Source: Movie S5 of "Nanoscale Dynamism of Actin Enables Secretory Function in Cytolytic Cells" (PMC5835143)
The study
The authors use live-cell super-resolution microscopy to examine filamentous actin at the immune synapse, the contact face that natural killer (NK) cells form on a target or activating surface, and how it relates to secretion of lytic granules.

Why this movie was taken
It compares an untreated cell with one given a drug that stabilizes actin filaments. The cells are NK92, a human NK cell line, expressing LifeAct-mEmerald, a reporter of F-actin (shown in grey; brighter means more F-actin signal). They were spread for 30 min on glass coated with anti-CD18 and anti-NKp30 antibodies, which engage an integrin and an activating receptor. Left panel: control cell. Right panel: cell treated with 1 µM jasplakinolide; the time between drug addition and the first frame is not stated for this movie. Imaging is live TIRF-SIM at the cell face on the glass, one frame every 5 s; the printed clock runs from 0 to 95 s. Scale bar 5 µm.

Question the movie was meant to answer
How do the actin network and the cell outline behave over time in the control cell and in the jasplakinolide-treated cell?

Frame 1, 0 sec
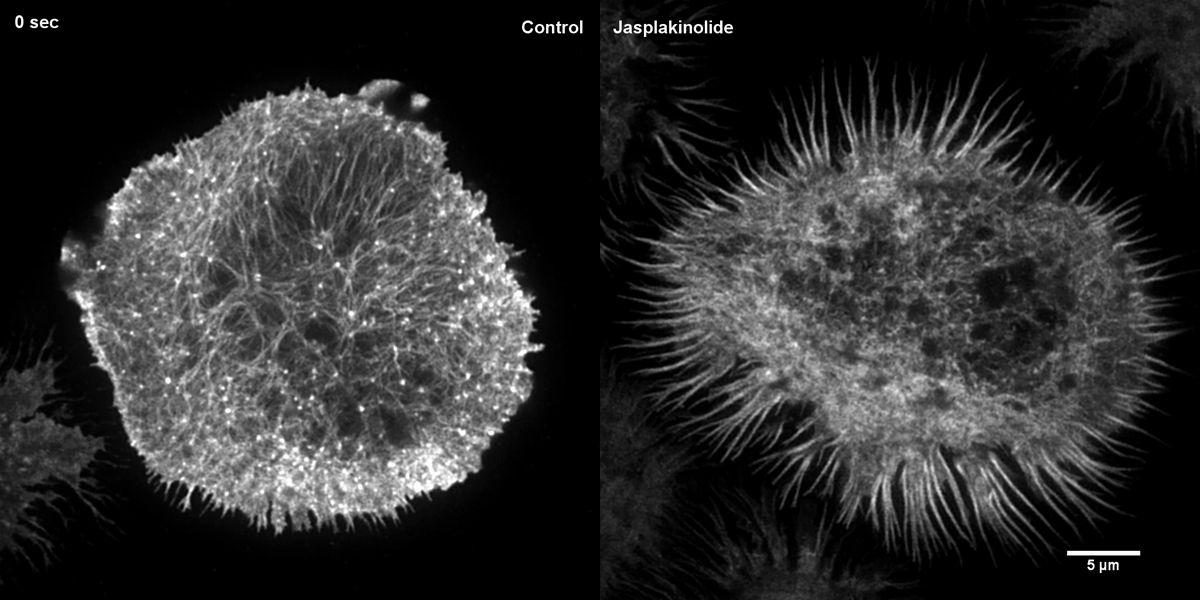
The NK cells have spread against antibodies that stand in for a target, engaging the integrin through CD18 and the activating receptor NKp30, and have built a flat synapse lined with cortical actin. In NK cells generally, Arp2/3-branched actin pushes the edge outward while myosin II and filament disassembly remodel the interior, leaving pores through which lytic granules can reach the membrane. Jasplakinolide blocks disassembly and can also promote nucleation, tying up monomer, so the comparison asks how far this architecture depends on filament turnover.

The control cell holds a broad, nearly round contact: LifeAct reports a dense peripheral band with short spikes, many compact actin foci (probably Arp2/3-nucleated), and a looser interior where long filaments and bundles converge on nodes and enclose actin-poor gaps.

The treated cell already differs. Its oval body carries a fine, irregular mesh with few distinct foci, actin-poor openings and no comparable long interior bundles, and it is fringed by radial actin spikes several micrometres long. These could be filopodia or retraction fibres left by a withdrawing edge; a still frame cannot decide. Spikes also fringe its treated neighbours, but the control's neighbour has some too, so they are not unique to the drug.

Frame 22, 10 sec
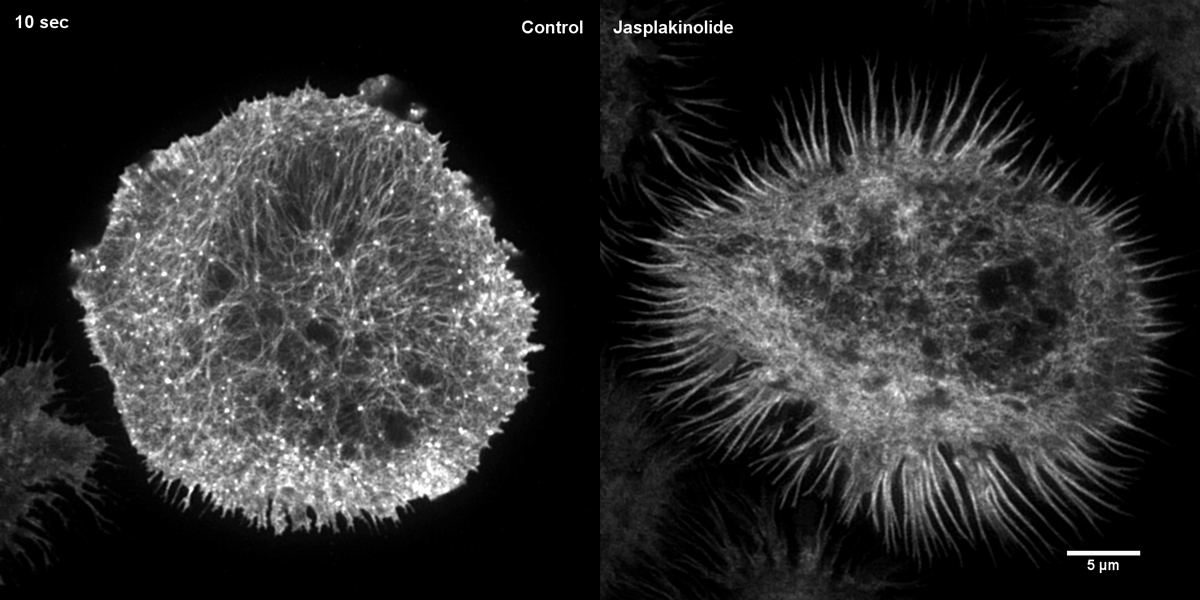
The control cell is rebuilding its interior actin within seconds while its contact area stays almost constant. Bundles that arched between the central nodes thin and loosen over two successive 5 s steps, the node beside the central gap, on the side away from the neighbour, starts to lose LifeAct signal, and the compact node above the centre breaks into several smaller foci. Some foci stay put while a small cluster begins to brighten in the lower interior. The larger actin-poor gaps persist, though their borders are redrawn. This fits severing and disassembly, probably with cofilin's help, balanced by new assembly, with myosin II perhaps pulling filaments between nodes; bundles lifting out of the thin TIRF layer could also contribute. The edge moves more than the constant area suggests: above the neighbour, a blurred, ruffle-like lobe pulls back by about 1.4 µm.

The treated cell barely changes: its mesh openings and individual spikes remain recognisable in place, and its margin moves by only about 0.1 µm. That is what blocked turnover predicts. The spikes neither extend nor retract noticeably, but 10 s is too short to settle their origin.

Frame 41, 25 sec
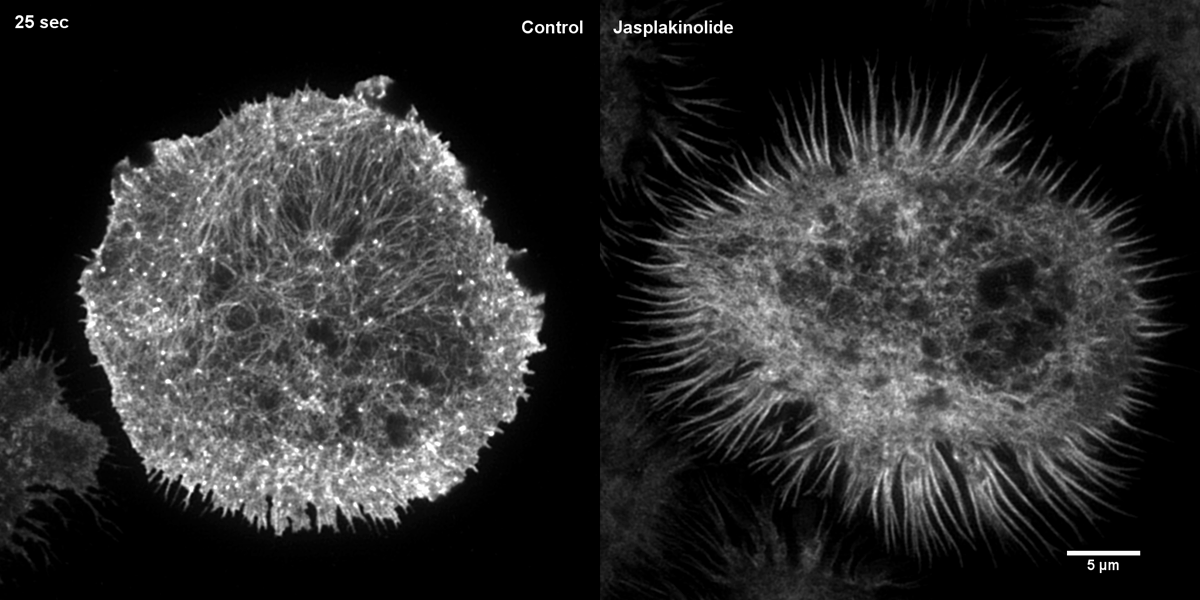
The control cell keeps remodelling its interior actin, but some parts turn over much faster than others. Between the central node and the flank facing away from the neighbour, the criss-crossing bundles below the node give way to a finer, dimmer meshwork, and the actin-poor area there widens step by step. Just above it, filaments become more nearly parallel and slant out from the node, which would fit myosin II tension aligning them, though myosin is not imaged. On the opposite side, filaments close into a clear ring around a small gap, and in the lower interior the small cluster of foci brightens strongly. The fan above the node, several foci and the larger gaps persist, so local disassembly is roughly balanced by assembly or rearrangement elsewhere. Along the edge, the lobe above the neighbour finishes withdrawing and leaves a thin spike by 20 s, while short projections extend on the far side, with little net change in footprint.

The jasplakinolide-treated cell still holds its mesh, openings and spikes nearly fixed. At the end nearest the largest openings, however, the thin actin web between the spikes begins to draw in, by about 0.3 µm. The spikes behave as stable structures, not actively cycling filopodia, but how they formed remains unresolved.

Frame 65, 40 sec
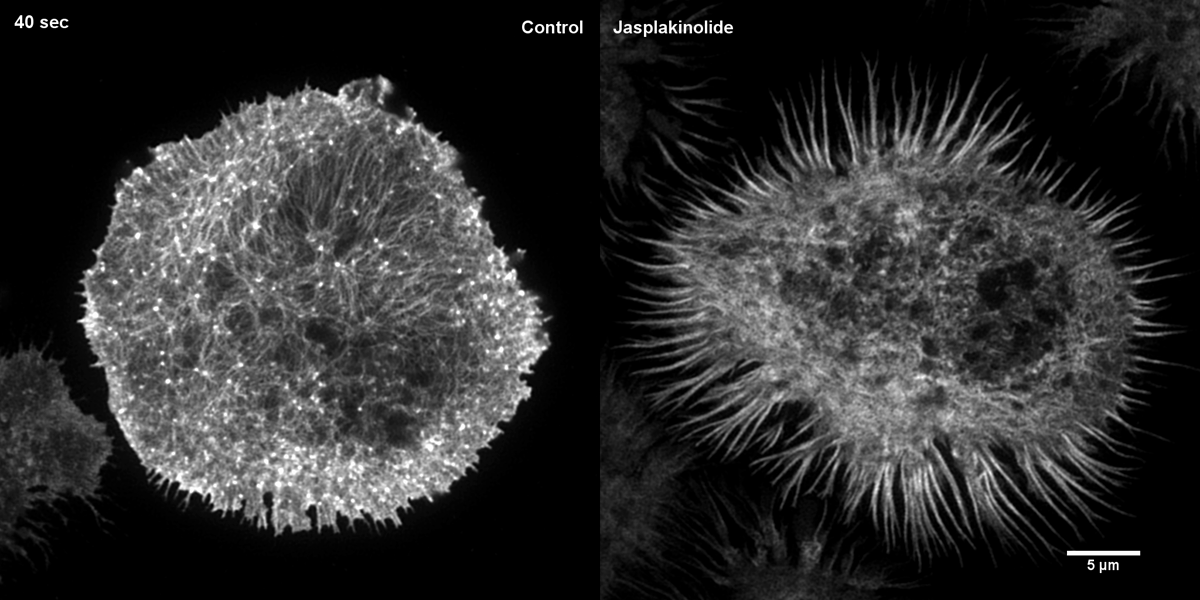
The control cell keeps its adhesive footprint while reorganising interior actin, with assembly and loss occurring a few micrometres apart. Below the central node, a small sheaf of nearly parallel filaments becomes distinct by 35 s and persists at 40 s, running from a stable bright focus. That focus may nucleate or anchor the filaments; existing filaments could also have been gathered into the sheaf. Beside the fan, another focus brightens progressively, while towards the lower flank away from the neighbour the network becomes dimmer and sparser. The ring-bounded gap persists and a second small opening becomes clearer beside it; a larger gap near the lower margin loses its sharp border as mesh encroaches. Openings are therefore being reshaped, although no granules are imaged. The edge alters only locally, but the untreated neighbour spreads steadily as a sheet that fills in between its own spikes, probably by Arp2/3-driven lamellipodial growth.

The jasplakinolide-treated cell retains nearly the same openings and spikes, yet its body is not holding still. At the end nearest the largest openings the web between the spikes withdraws another 0.4–0.5 µm while the spike tips stay put, so the bundles are left more exposed. Blocked turnover thus slows remodelling without stopping retraction.

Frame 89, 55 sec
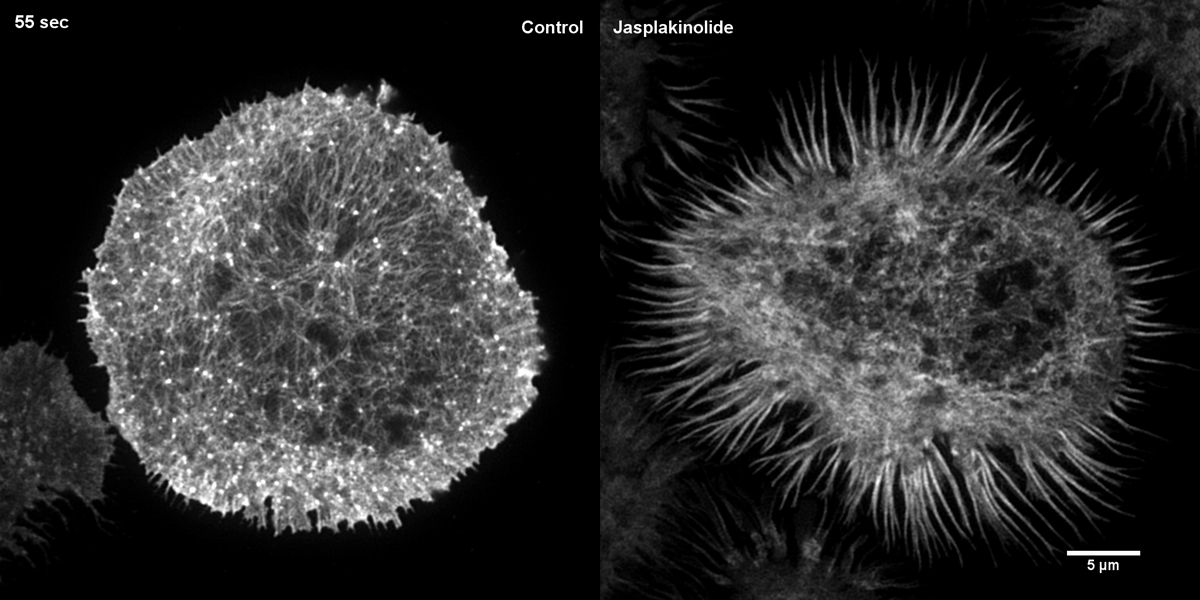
The control cell is replacing the arrangement of its interior filaments while some anchoring points stay put. The ring around the small gap on the neighbour's side is still recognisable at 45 s, but by 50 s crossing filaments have replaced it, so that opening's border lasted only tens of seconds. Straight filaments now run from the bright central focus toward a neighbouring one, and a short bundle appears below the central gap by 50 s and persists. Beside that gap, filaments come to radiate from a focus, forming a small aster. On the far side, the aligned, slanting filaments give way to a finer mesh, which suggests severing or a loss of tension along them. The central gap survives, whereas a smaller one nearer the far flank narrows. At the edge, the flap at the top shrinks, a small projection on the far flank largely disappears, and that flank withdraws slightly.

The jasplakinolide-treated cell keeps its large openings and its spikes in place, but the web between the spikes at one end draws in by another 0.4 µm or so. In neuronal growth cones, jasplakinolide likewise makes the edge retract and strips actin from between filopodia, and this needs myosin II (PMC3281045). Persisting contraction with little new assembly at the edge could act here too, though myosin is not imaged.

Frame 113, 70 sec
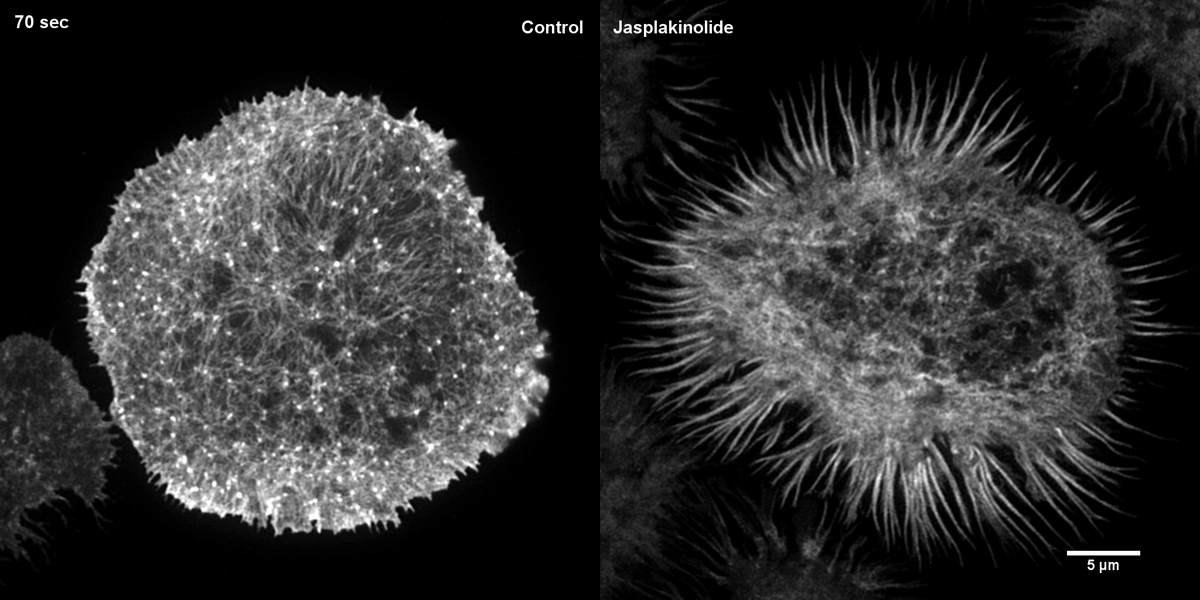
The control cell is building order back into its interior actin as well as taking it apart. On the neighbour's side, an opening regains its rim at the place where the ring broke down, clear by 65 s and still present at 70 s, and just above it filaments spread out around a cluster of foci. A gap can therefore recur at one site although its border is rebuilt. On the far side, aligned slanting filaments reappear where they had given way to mesh, so that loss was temporary. New assembly at the foci or myosin II gathering existing filaments could produce either pattern. The small aster beside the central gap, the bright central focus, its elongated neighbouring gap and the central gap persist, while the gap near the lower margin regains a sharper border.

At the edge, the top flap disappears and a small pointed projection forms nearby. On the lower far flank a bright lobe advances by about 0.8 µm, and notches along the lower margin fill in, as expected if lamellipodial actin grows between the spikes.

The jasplakinolide-treated cell retains its larger openings and spikes and forms no lobe. Its body continues to withdraw between the spikes at one end, by roughly another 0.4 µm, so the cell is still moving where it contracts but not protruding.

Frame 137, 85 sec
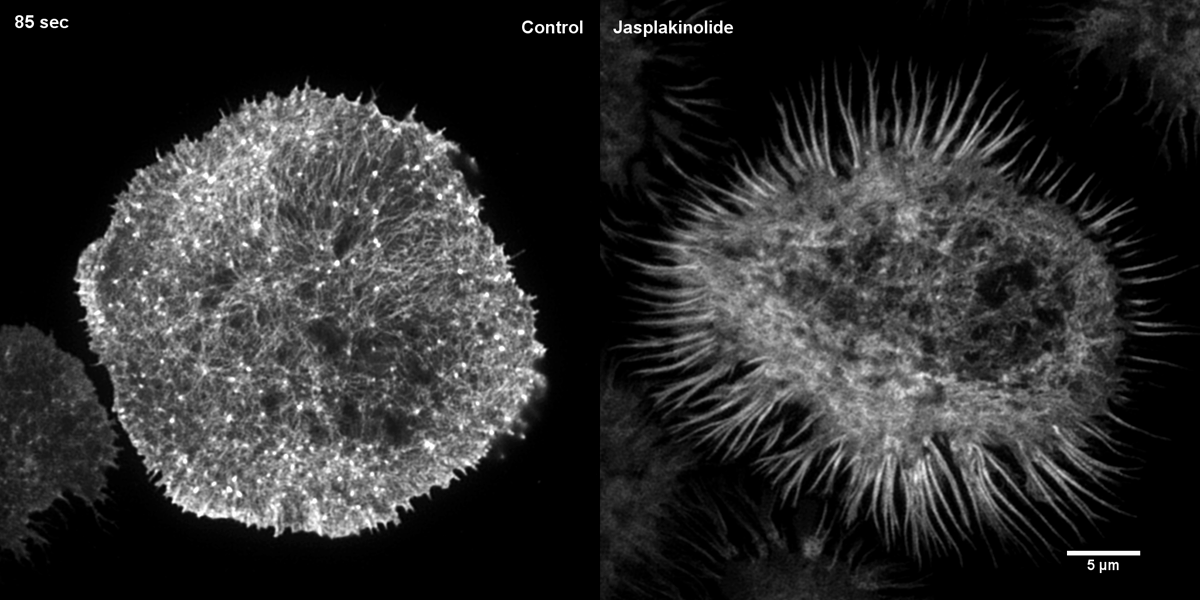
The control cell is now moving its edge as well as its interior, in opposite directions on different sides. On the neighbour's side, a spiky stretch of margin fills out into a smooth-rimmed lobe, clear by 80 s and still there at 85 s, as expected if Arp2/3-driven lamellipodial growth engulfs the short spikes; the lower margin fills in further in the same way. On the far flank, the bright lobe shrinks while dim, blurred flaps appear beyond the sharp margin there and higher up, probably ruffles lifting out of the TIRF layer. The overall footprint therefore stays nearly constant.

Inside, the filaments around the foci above the re-formed opening become more tangled, but the foci themselves stay bright. The slanting filaments keep their alignment, the small aster beside the central gap still stands out, and the actin-poor area below the slanting filaments dims a little more. The central focus and its elongated gap outlast these rearrangements.

The jasplakinolide-treated cell shows no new lobes, and its larger openings and spikes hold in place, consistent with blocked filament turnover. The web between the spikes at one end withdraws only about another 0.2 µm, so the retraction is slowing.

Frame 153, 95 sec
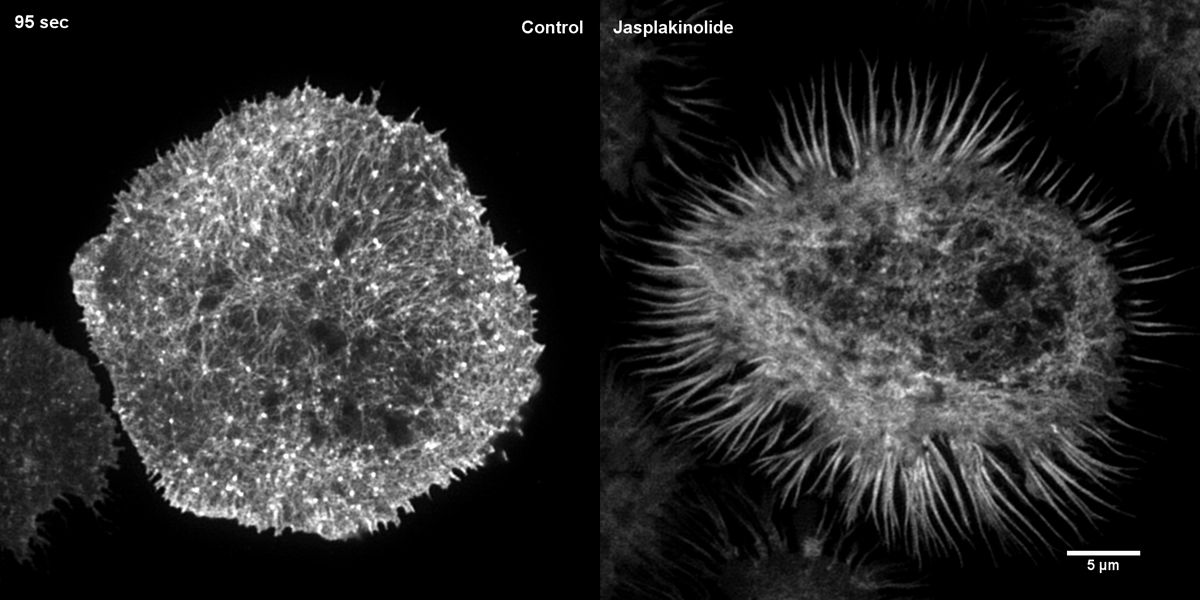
The control cell is still remodelling interior actin as the movie ends. Beside the central gap, the focus at the centre of the small aster brightens slightly, but the filaments radiating from it are now shorter and less orderly, so the focus can outlast the array around it. In B cell synapses such foci are built by Arp2/3 and hardly depend on myosin IIA (PMC6917489), which makes nucleation at the focus a reasonable guess here. On the neighbour's side of the central gap, curved filaments frame several small rounded openings, one of them at the site of the earlier ring. The central gap, the bright central focus and its elongated gap persist.

The lobe facing the neighbour advances roughly another 0.5 µm, as expected of continued lamellipodial growth. On the far flank, the upper blurred flap fades and is gone by 95 s, while a small, focus-rich bulge fills in around a spike lower down.

The jasplakinolide-treated cell ends with its largest openings and most spikes recognisable, and the withdrawal of its body at one end has nearly stopped after about 2 µm. Its fine mesh has changed too, but about three times more slowly than the control's. This supports dependence on filament turnover. At the withdrawing end the long spikes are at least partly pre-existing bundles exposed by retraction; how they first formed is unseen.

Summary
These NK92 cells flatten against antibodies that mimic a target and line the contact with cortical actin. In the control cell, LifeAct shows a dense edge band, compact foci and interior filaments that converge on nodes and enclose openings. The cell rebuilt these within tens of seconds: a ring on the neighbour's side, clear at 25 s, had dissolved by 50 s, and an opening regained its rim at the same site by 65 s; a small aster stood beside the central gap from 50 s to 85 s and its centre outlasted it. The larger gaps kept their positions. The contact area stayed within about 1% while parts of the edge moved by 1–2 µm: a ruffle-like lobe was lost by 25 s, a far-flank lobe grew and shrank, and the lower margin and the side facing the neighbour filled in late.

The jasplakinolide-treated cell kept its larger openings and spikes recognisable for 95 s, and its fine mesh changed about three times more slowly than the control's. Its outline did move: at the end nearest the largest openings the body margin drew in by about 2 µm, mostly between 20 and 75 s, while spike tips stayed put. Filament turnover probably sustains the control's remodelling; myosin II may contribute.

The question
The control cell continually reorganises its actin while keeping a nearly constant, rounded footprint with local protrusion and withdrawal; compare 25, 55, 70 and 95 s. The treated cell remodels slowly, largely preserves its larger openings and long spikes, and withdraws its body at one end without forming new lobes; compare 0, 40, 70 and 95 s.

The movie answers clearly for these two cells that remodelling is slower with the drug. It answers only partly for the drug's effect on outline, because the treated cell was already spiky at 0 s, when the spikes formed is unseen, and there is one main cell per condition. Granules and secretion are not imaged.

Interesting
1. The treated body withdraws while many spikes stay put and become more exposed. This favours bundles left behind by retraction over growing filopodia, at least at that end. Growth cones given jasplakinolide retract in a similar way, and blocking myosin II first prevents it (PMC3281045). Moderately sure; part of the web could also have lifted off the glass. Image from drug addition with a membrane marker and test myosin II inhibition, for example with para-nitroblebbistatin.

2. Large openings, about 1 µm² or more, keep their positions for 95 s in both cells, even though the control's mesh around them is rebuilt; small openings close sooner, and sooner in the control. Something may hold the large ones open, such as a docked granule or organelle, or actin may simply be sparse there. The persistence is clear; the cause is a guess. Co-image granules, the centrosome and myosin II, and measure opening lifetimes across cells.

3. The control's neighbour roughly doubles its visible contact area over 95 s as a sheet fills in between spikes, much as the control's own lobe and lower margin did, whereas the treated cell's web between spikes withdraws. Lamellipodial growth between spikes may be what the drug removes. Fairly sure of the change, unsure of the mechanism or any influence between cells. Inhibit Arp2/3 with CK-666 and compare isolated with neighbouring cells.

